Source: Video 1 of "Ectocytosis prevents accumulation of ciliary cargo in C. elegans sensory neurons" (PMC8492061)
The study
The authors image the amphids, paired sense organs in the worm's head in which the ciliated endings of sensory neurons are associated with glial cells, including the amphid sheath glia (AMsh). They study how membrane and proteins of the cilia are handled by the neurons and their surroundings.

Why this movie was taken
When live worms are soaked in the lipophilic dye DiI, a subset of amphid neurons takes it up through their cilia. Earlier work reported dye in AMsh only if the neurons were stained first. Here a DiI-stained day 1 adult expressing cytoplasmic CFP in AMsh was immobilised with 10 mM tetramisole and filmed by confocal microscopy in a single focal plane, about 1.23 s between frames, for about 8 min. DiI is shown in black and AMsh::CFP in cyan, on a white background. There is one panel, with a clock in seconds. A bracket marks the cilia, a dashed arrow points towards the AMsh cell body (soma), and orange arrowheads are added by the authors. Scale bar 5 µm.

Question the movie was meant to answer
Where is DiI-stained material found relative to the cilia and the AMsh glia, and does its distribution change over minutes?

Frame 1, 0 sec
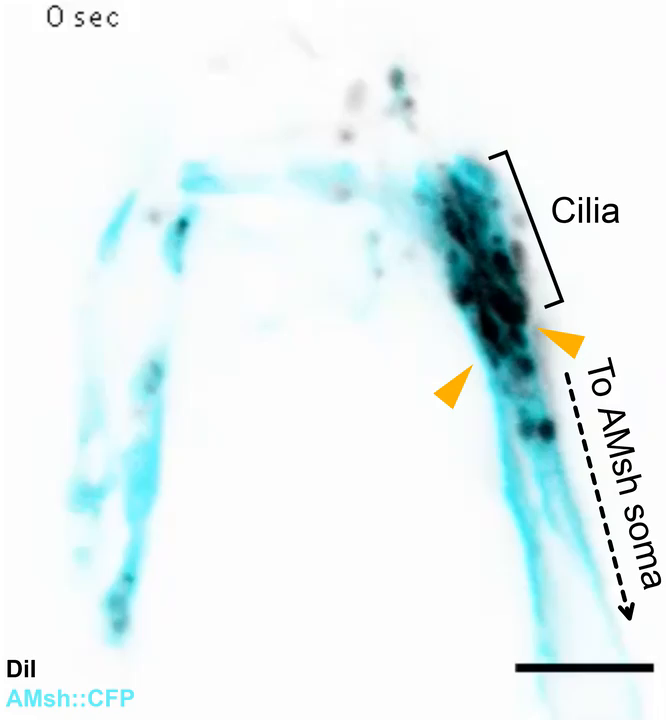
The amphid is a sense organ built by neurons and glia together: ciliated dendrite tips run into a channel formed by the sheath glia (AMsh) and, further forward, the socket glia, where some cilia reach the outside. The AMsh end wraps these tips, controls their surroundings and connects by a long process to its soma further back. DiI inserts into membranes, so dye taken up by exposed cilia marks neuronal membrane and whatever derives from it. Because earlier work found DiI in AMsh only after the neurons had stained, the movie can test whether stained membrane leaves the neurons and enters the glia.

At the start, the neurons are already heavily loaded: DiI fills the bracketed cilia and continues just behind them, around the arrowheads, where the ciliary bases and dendrite tips probably lie. AMsh cytoplasm surrounds this bundle and extends back as narrow strands. Stained material is not confined to the cilia. Rounded DiI bodies, including a pair several micrometres behind the bracket, lie within the AMsh outline, and smaller spots overlap glial CFP in the opposite amphid. They are probably vesicles carrying neuron-derived membrane, but one still frame cannot show their origin, their movement, or whether they lie inside glial cytoplasm or in neuronal endings it wraps.

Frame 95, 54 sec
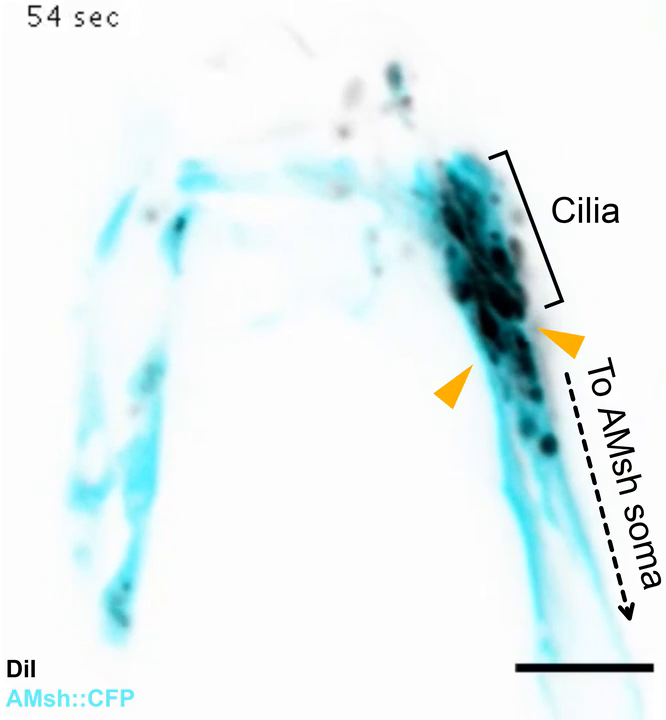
Stained membrane behind the cilia is now moving toward the AMsh soma, as separate bodies rather than as a spreading haze. Of the earlier pair, the darker body creeps back about half a micrometre while its paler neighbour barely moves, so the two separate. Another body, close behind the arrowheads at first, stays nearly still, then shifts back by roughly a micrometre, mostly between about 24 and 44 sec. More bodies now trail from the loaded ciliary-base region within the AMsh outline.

The cilia and AMsh outline hold their positions, which argues against whole-worm drift. Unequal, intermittent movement suggests individual vesicles, perhaps large cargo pulled in short runs by glial motors and slowed by crowding; neither motors nor cytoskeleton is labelled. This strengthens the vesicle reading, but their release from a neuron is not resolved, and movement inside a wrapped dendrite remains possible. The opposite amphid shows no comparable net transport.

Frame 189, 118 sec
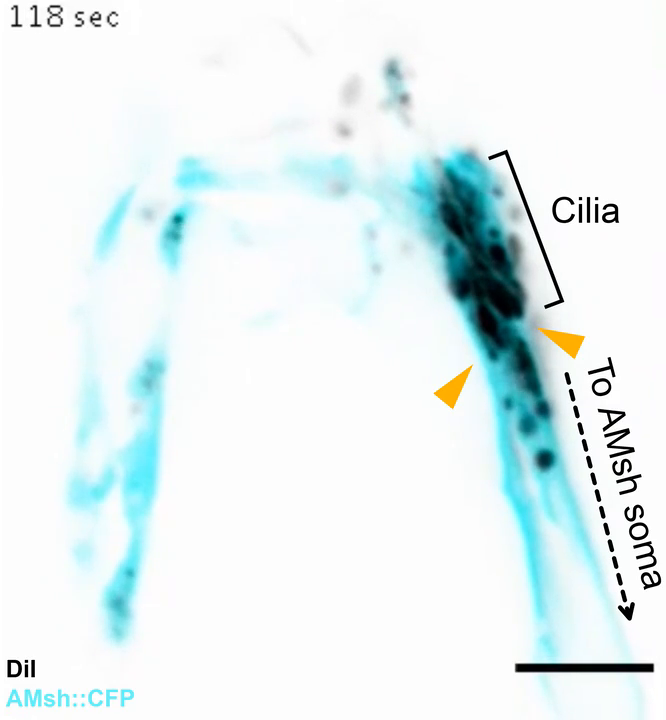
Stained bodies keep travelling toward the AMsh soma, slowly and in uneven steps. The leading dark body moves back about half a micrometre over the minute, with about half of that in the last 13 sec. The body following it moves about 0.7 µm and also steps late, so it draws clear of the loaded region around the ciliary bases. The paler body between them hardly moves, and the cilia and glial outline stay put, so this is not tissue drift. A small spot on the inner side becomes distinct from about 73 sec, but in one focal plane it may simply have come into focus.

The leading body is roughly 0.7 µm across and ringed by AMsh CFP. That is probably too large for a slender dendrite, which favours a vesicle in glial cytoplasm, perhaps an endosome, though its bounding membrane is unresolved. The cilia remain heavily stained, and no body is seen leaving one. In the opposite amphid, spots rearrange locally without clear net transport.

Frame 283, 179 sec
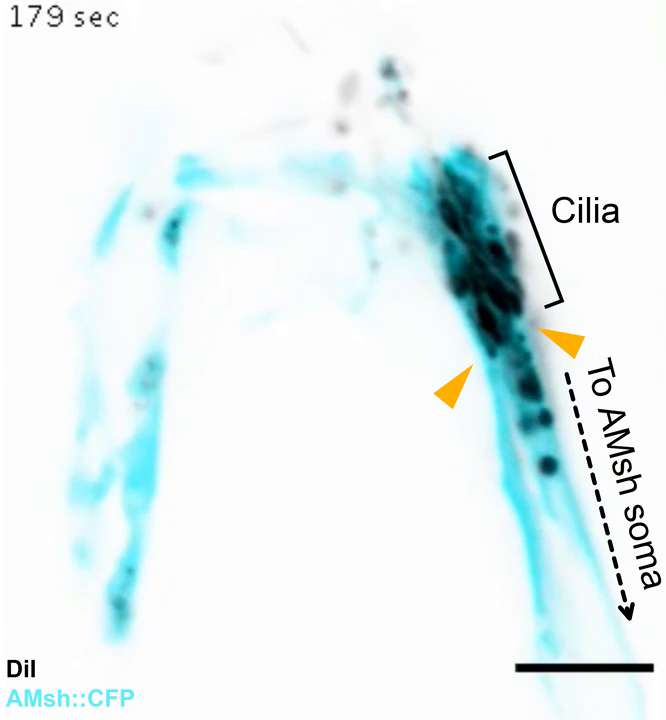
Stained membrane now leaves the ciliary region in at least two ways: large bodies that creep and a small carrier that travels fast. The small inner spot, which I thought might simply have come into focus, is mobile: from about 123 sec it runs about 3.5 µm toward the AMsh soma in 12 sec (roughly 0.3 µm/s), then rests until about 162 sec. By 164 sec the resting spot has gone and a fainter one, probably the same carrier, lies farther back; it covers over 4 µm by 169 sec (about 0.6 µm/s) and is lost by 172 sec. Two directed runs with a stall fit motor-driven transport. Both follow the CFP-poor gap between glial strands, so it may be an endosome moving inside a dendrite rather than in AMsh.

The large bodies remain within glial CFP. The leader advances only about 0.25 µm, mostly after 137 sec, while its follower moves about 0.35 µm, mostly before then, and draws level with the stationary paler body. Behind the arrowheads, elongated stained material becomes a rounded body about 1 µm across, with less dye between it and the ciliary bases. This suggests separation, though no scission is resolved.

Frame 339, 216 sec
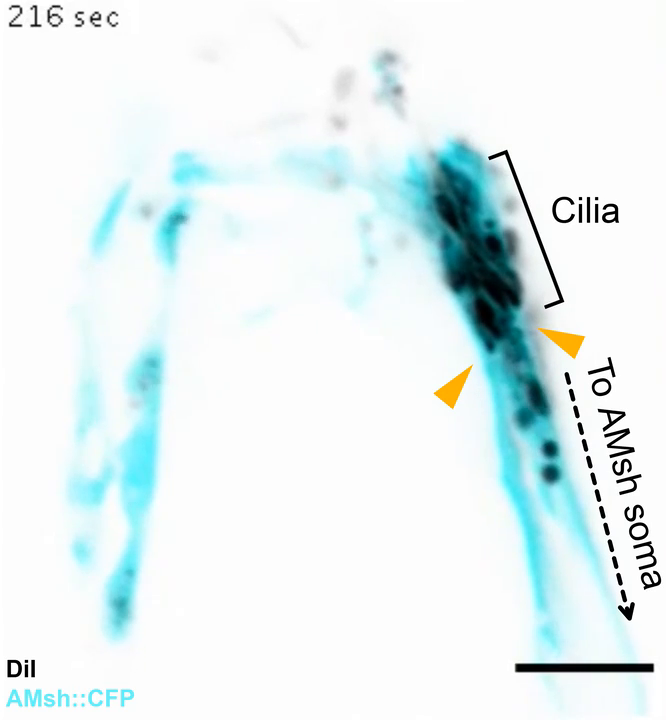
Individual stained bodies keep moving toward the AMsh soma, each on its own schedule. The follower makes its longest advance so far: from about 184 sec it travels back roughly 1.1 µm (about 0.04 µm/s), leaving the paler body behind. The leader gains only about 0.3 µm and stops by about 196 sec, so the gap between them halves, but they stay distinct and no fusion is seen. Passive flow should carry neighbours together, so this fits intermittent motor pulling or local obstruction, though neither is labelled. The paler body, cilia and nose tissue shift about 0.2 µm the opposite way, so slight head movement cannot explain the transport.

The large body behind the arrowheads does not stay round. From about 196 sec its front extends toward the soma and it becomes a narrow, lobed shape; its rear then follows, so by 216 sec the whole body has moved back about 0.5 µm. Either it is a deformable membrane compartment being drawn along, front first, or two overlapping vesicles are separating. Both bodies ahead remain within glial CFP, supporting a glial location, but transfer out of a neuron is still unseen.

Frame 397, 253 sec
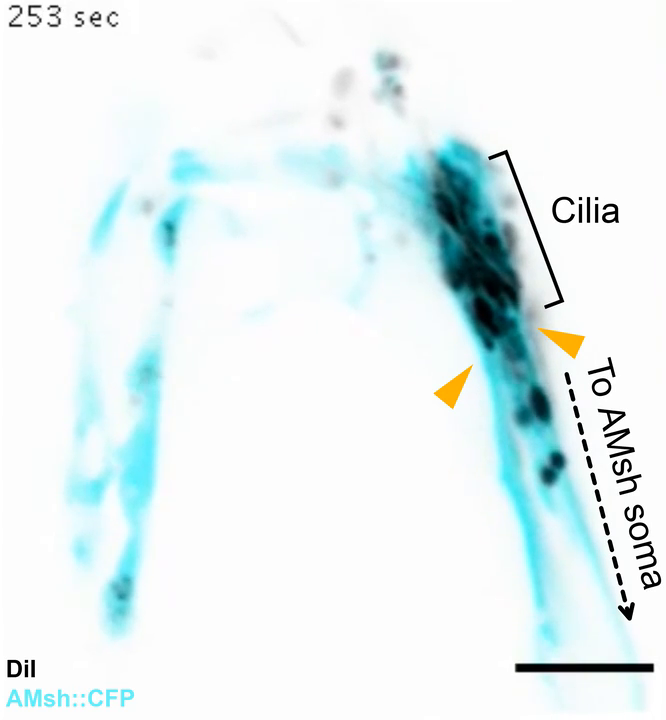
The AMsh process now brings two stained bodies together without visibly merging them. The follower travels about 0.5 µm toward the AMsh soma, mostly before 236 sec, and slides to the outer side of the nearly halted leader. They then stay pressed together with two distinct outlines, so this looks like docking or crowding at a shared obstacle. Fusion of glial endosomes could follow such contact, but none is seen.

The lobed body behind them smooths into a dark oval of about the same length and advances roughly 0.3 µm alongside the stationary paler body. A wispy tail toward the ciliary bases, present at about 221–231 sec, is no longer distinct by 253 sec. The oval's failure to split favours one deformable compartment over two vesicles separating. A clearer gap now lies between it and the still heavily stained ciliary bases, which suggests detachment, though no scission is resolved.

In the opposite amphid, spots within glial CFP rearrange abruptly at about 226–236 sec and then settle. They change shape and darkness together, so no single spot can be followed and no transport is shown there.

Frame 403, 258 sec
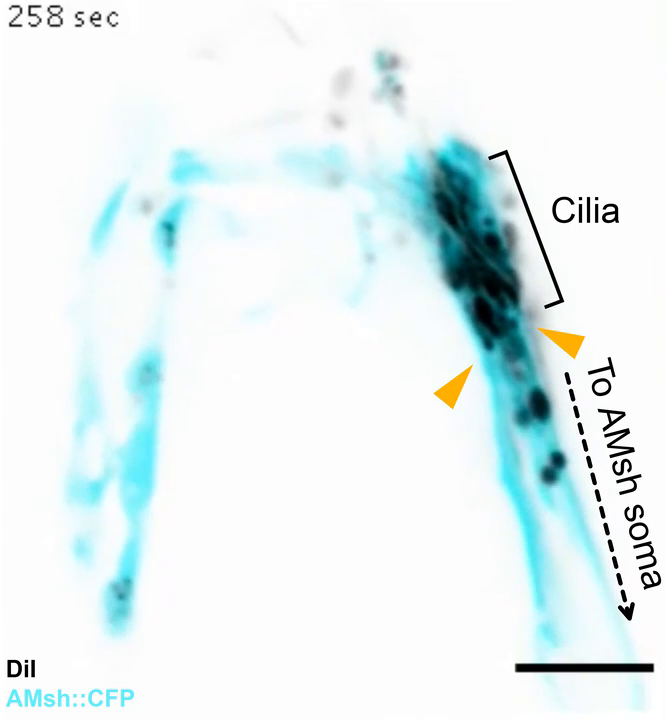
The stained bodies make no net progress over these 5 s, but the glia is briefly deformed. At 255 sec the inner AMsh strand bows toward the midline by about 0.6 µm, then is back in line by 258 sec. The touching pair shifts about 0.35 µm the same way and tilts slightly, and both bodies return to their starting places. The oval and paler bodies behind the cilia barely move, and the cilia themselves hold still.

A local push that recovers this fast looks like elastic tissue being bent, probably by a small pharyngeal or head-muscle twitch that escapes the tetramisole; no muscle is labelled. It is not vesicle transport, which has been slow and directed toward the soma.

The pair moving with the bending glia, and keeping two outlines, fits cargo held within the AMsh process, although a wrapped dendrite would be carried along too. It also shows that brief sideways jumps can be mechanical, whereas the earlier lasting rearward advances are not explained by this.

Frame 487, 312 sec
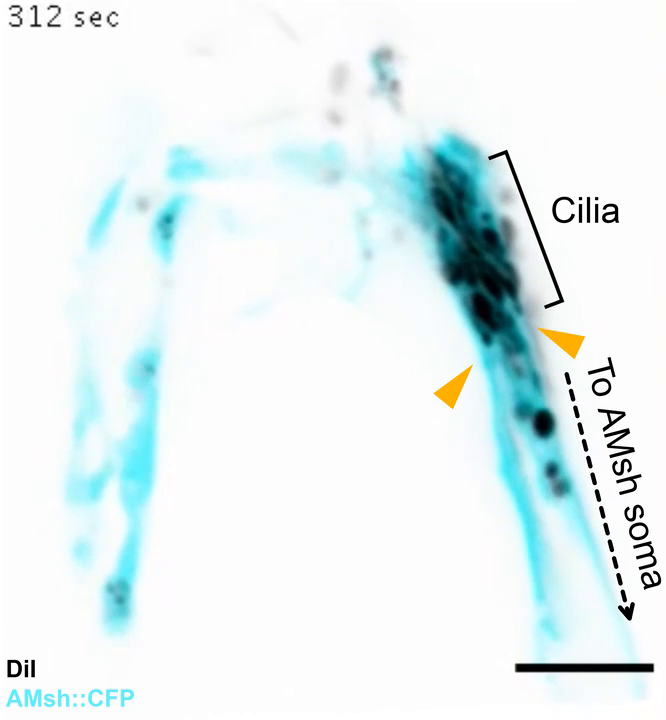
The AMsh process now turns its paired cargo as a unit while the larger oval body behind it resumes its advance. Between 258 and about 287 sec, the touching bodies pivot: the leader swings outward and the follower inward, until they lie nearly in line along the process. Their shared centre gains roughly 0.6 µm toward the soma by about 300 sec, then slips back by nearly 0.2 µm by 312 sec. They stay in contact and remain distinct, so they are probably docked rather than fused. Turning into line may let them pass a narrow stretch, or reflect uneven motor pull. Their later paling could be a slight change of depth.

The oval rounds up and creeps about 0.3 µm by 302 sec, then covers a similar distance in the last 10 sec, leaving the paler body behind. It advances just as the pair slips back, and cilia and glial outline shift only about 0.1 µm, so the bodies are moving independently rather than with bending tissue. A thin stained streak now lies between the oval and ciliary bases; it could be a membrane tether or a separate carrier, so the detachment I suggested earlier remains uncertain.

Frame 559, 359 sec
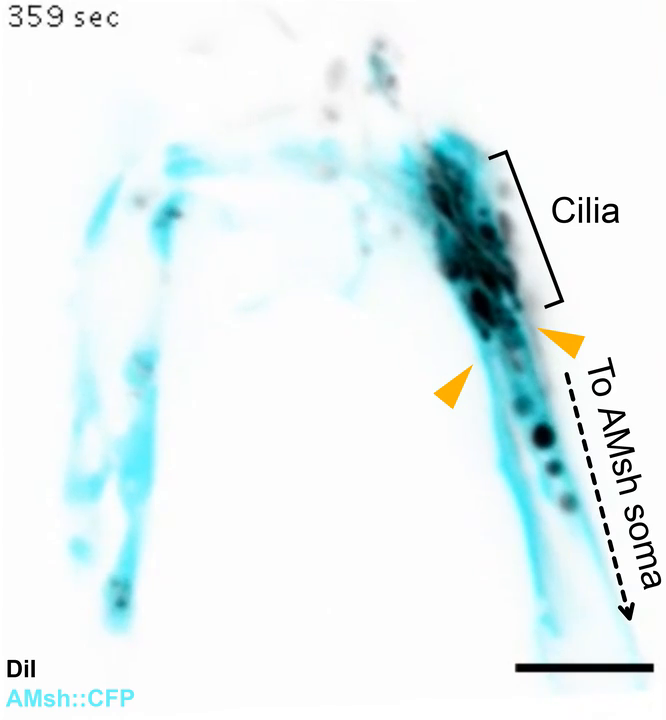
The AMsh process now separates the paired cargo it held together: the leading body pulls away while its follower stays almost still. They remain close until about 329 sec, then the leader advances roughly 0.6 µm toward the AMsh soma by 359 sec, doubling the distance between their centres. Their contact was therefore temporary, without merging, as expected for separate vesicles that were crowded or loosely docked. The leader probably regained motor pull or passed an obstacle, though neither is labelled.

The large oval behind them rounds up and creeps almost steadily, about 0.45 µm (0.01 µm/s), closing on the stalled follower. The thin streak linking it toward the ciliary bases fades as a gap of glial CFP opens there. This favours detachment over a lasting tether, though a thread outside the focal plane would be missed. The paler body shifts about 0.25 µm toward the cilia, partly with slight nose movement, so tissue drift cannot explain the rearward advances. The cilia remain heavily stained.

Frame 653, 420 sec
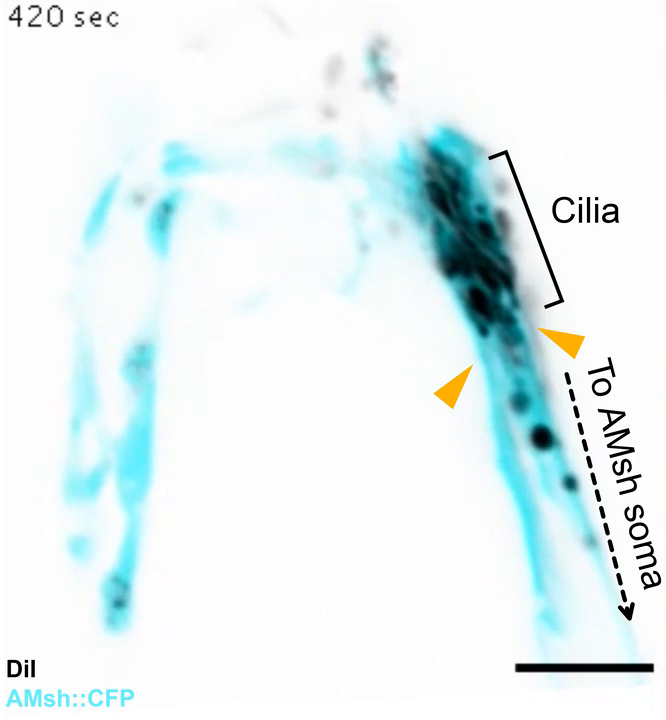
The AMsh process now sends two stained bodies toward its soma in succession, while the large body behind them stalls. The leader makes its fastest move so far, a leap of about 0.7 µm between 369 and 373 sec (roughly 0.2 µm/s), then slows, covering about 1.6 µm in all. It pales sharply as it follows the thin outer strand of glial CFP, probably leaving the focal plane rather than losing dye.

Its follower first shifts toward the same strand, then from about 388 sec advances in steps, about 0.8 µm by 408 sec. By 410 sec it has slipped back about 0.2 µm, and it regains this ground by 420 sec. It becomes oval along its path and a small stained spot trails it between about 398 and 413 sec. Pulling could stretch a vesicle and draw out a tubule, and the slip would then be elastic recoil, but no connection or separation is resolved.

The large body stops its earlier creep, perhaps because it is too wide for the narrowing route. Cilia and glia shift only about 0.1 µm, so this is transport, probably by intermittently engaged motors. The cilia remain heavily stained.

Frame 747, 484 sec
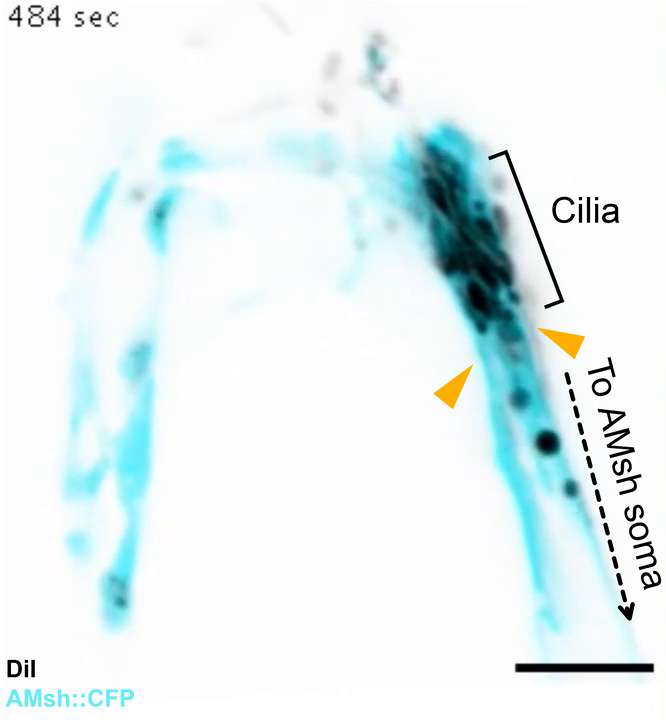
The follower keeps advancing along the AMsh process and is joined by small stained carriers before it jumps back in the last image. It gains about 0.6 µm toward the AMsh soma by 472 sec. Between about 455 and 477 sec at least two small spots pass from the flank of the large body to the follower's rear (roughly 0.1 µm/s). By 482 sec follower and spot form one pear-shaped body, which may be fusion or overlap in this plane. The spots could have been shed by the large body, but no budding is resolved.

At 484 sec the body is a smaller oval about 0.4 µm nearer the cilia, with a faint stained trail ahead of it along the strand. The large body does not retreat and the glia shift only about 0.1 µm, so tissue drift is unlikely. Recoil of a stretched compartment, or a pull by an opposing motor, could explain the jump; one image cannot show whether reverse transport would last.

The large body lurches about 0.2 µm back at 437–440 sec, returns at 442 sec, then shifts a similar distance again after about 465 sec. The leader travels at least another 0.5 µm before fading by about 442 sec. The paler body stays nearly put and the cilia remain heavily stained.

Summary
Ciliated neuron endings and the AMsh glia that wraps them form one sense organ. DiI enters the neurons' cilia, so stained bodies in the glia probably carry neuron-derived membrane; other work reports that AMsh engulfs vesicles released from amphid cilia (PMC12675366). From 0 sec, the cilia were heavily loaded and discrete bodies already lay behind them within AMsh CFP. The leading body crept toward the AMsh soma in uneven steps, touched its follower by about 253 sec without visible fusion, separated by 359 sec, leapt at roughly 0.2 µm/s at 369–373 sec and left view by about 442 sec. The follower moved back about 5 µm, was joined by small stained spots, and jumped back about 0.4 µm in the last image. Elongated material behind the ciliary bases rounded up (179 sec), passed a paler body that made no advance and lay clear of the bases by 359 sec. Across the movie the paler body and nearby head tissue drift roughly 0.5–1 µm forward. That opposes the transport, so rearward advances are underestimated.

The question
Stained material lies in the cilia, around their bases, and as separate bodies within the AMsh outline several micrometres further back. Its distribution changes over minutes: bodies travel toward the AMsh soma, while the cilia stay heavily stained. Compare 0, 179, 253, 359 and 484 sec. The movie answers the question clearly for position and movement. It answers only partly whether the neurons supply the glia: the large body becomes separated from the ciliary bases between 179 and 359 sec, but no scission or uptake is resolved. A single plane, cytoplasmic CFP and no neuronal membrane marker cannot fully exclude wrapped dendrites. Arrival at the soma is not seen.

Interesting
1. Neighbouring bodies move independently: one does not advance, others pause, and short backward slips occur (about 300–312, 410 and 484 sec). Glial motors may engage intermittently, stretched compartments may recoil, or vesicles may differ in maturity. The independence is quite certain, the mechanism is not. Test by imaging glial microtubules and RAB-5/RAB-7 markers, and disrupting dynein or kinesin only in AMsh.

2. A small spot ran about 3.5 µm at roughly 0.3 µm/s (123–135 sec), rested, then probably ran over 4 µm more at about 0.6 µm/s (162–169 sec), along a CFP-poor gap. It may be a dendritic endosome, so dye could leave the cilia by a neuronal and a glial route. Directed movement is quite certain; the location has low confidence: one spot, one plane. Test with fast volume imaging and labelled dendrites.

3. The large body, nearly 1 µm across, stretched into lobes, became a smooth oval and rounded as it separated from the ciliary bases. The glia might be pulling off bulky neuronal membrane rather than collecting only tiny vesicles. Elsewhere, AMsh actively engulfs pieces of AFD endings with phagocytosis machinery (PMC8079151), but neurons could also shed such a body themselves. Confidence is moderate for the shape change, low for pulling. Test with a neuronal membrane protein marker, correlative electron microscopy, and blocking engulfment or actin remodelling in AMsh.

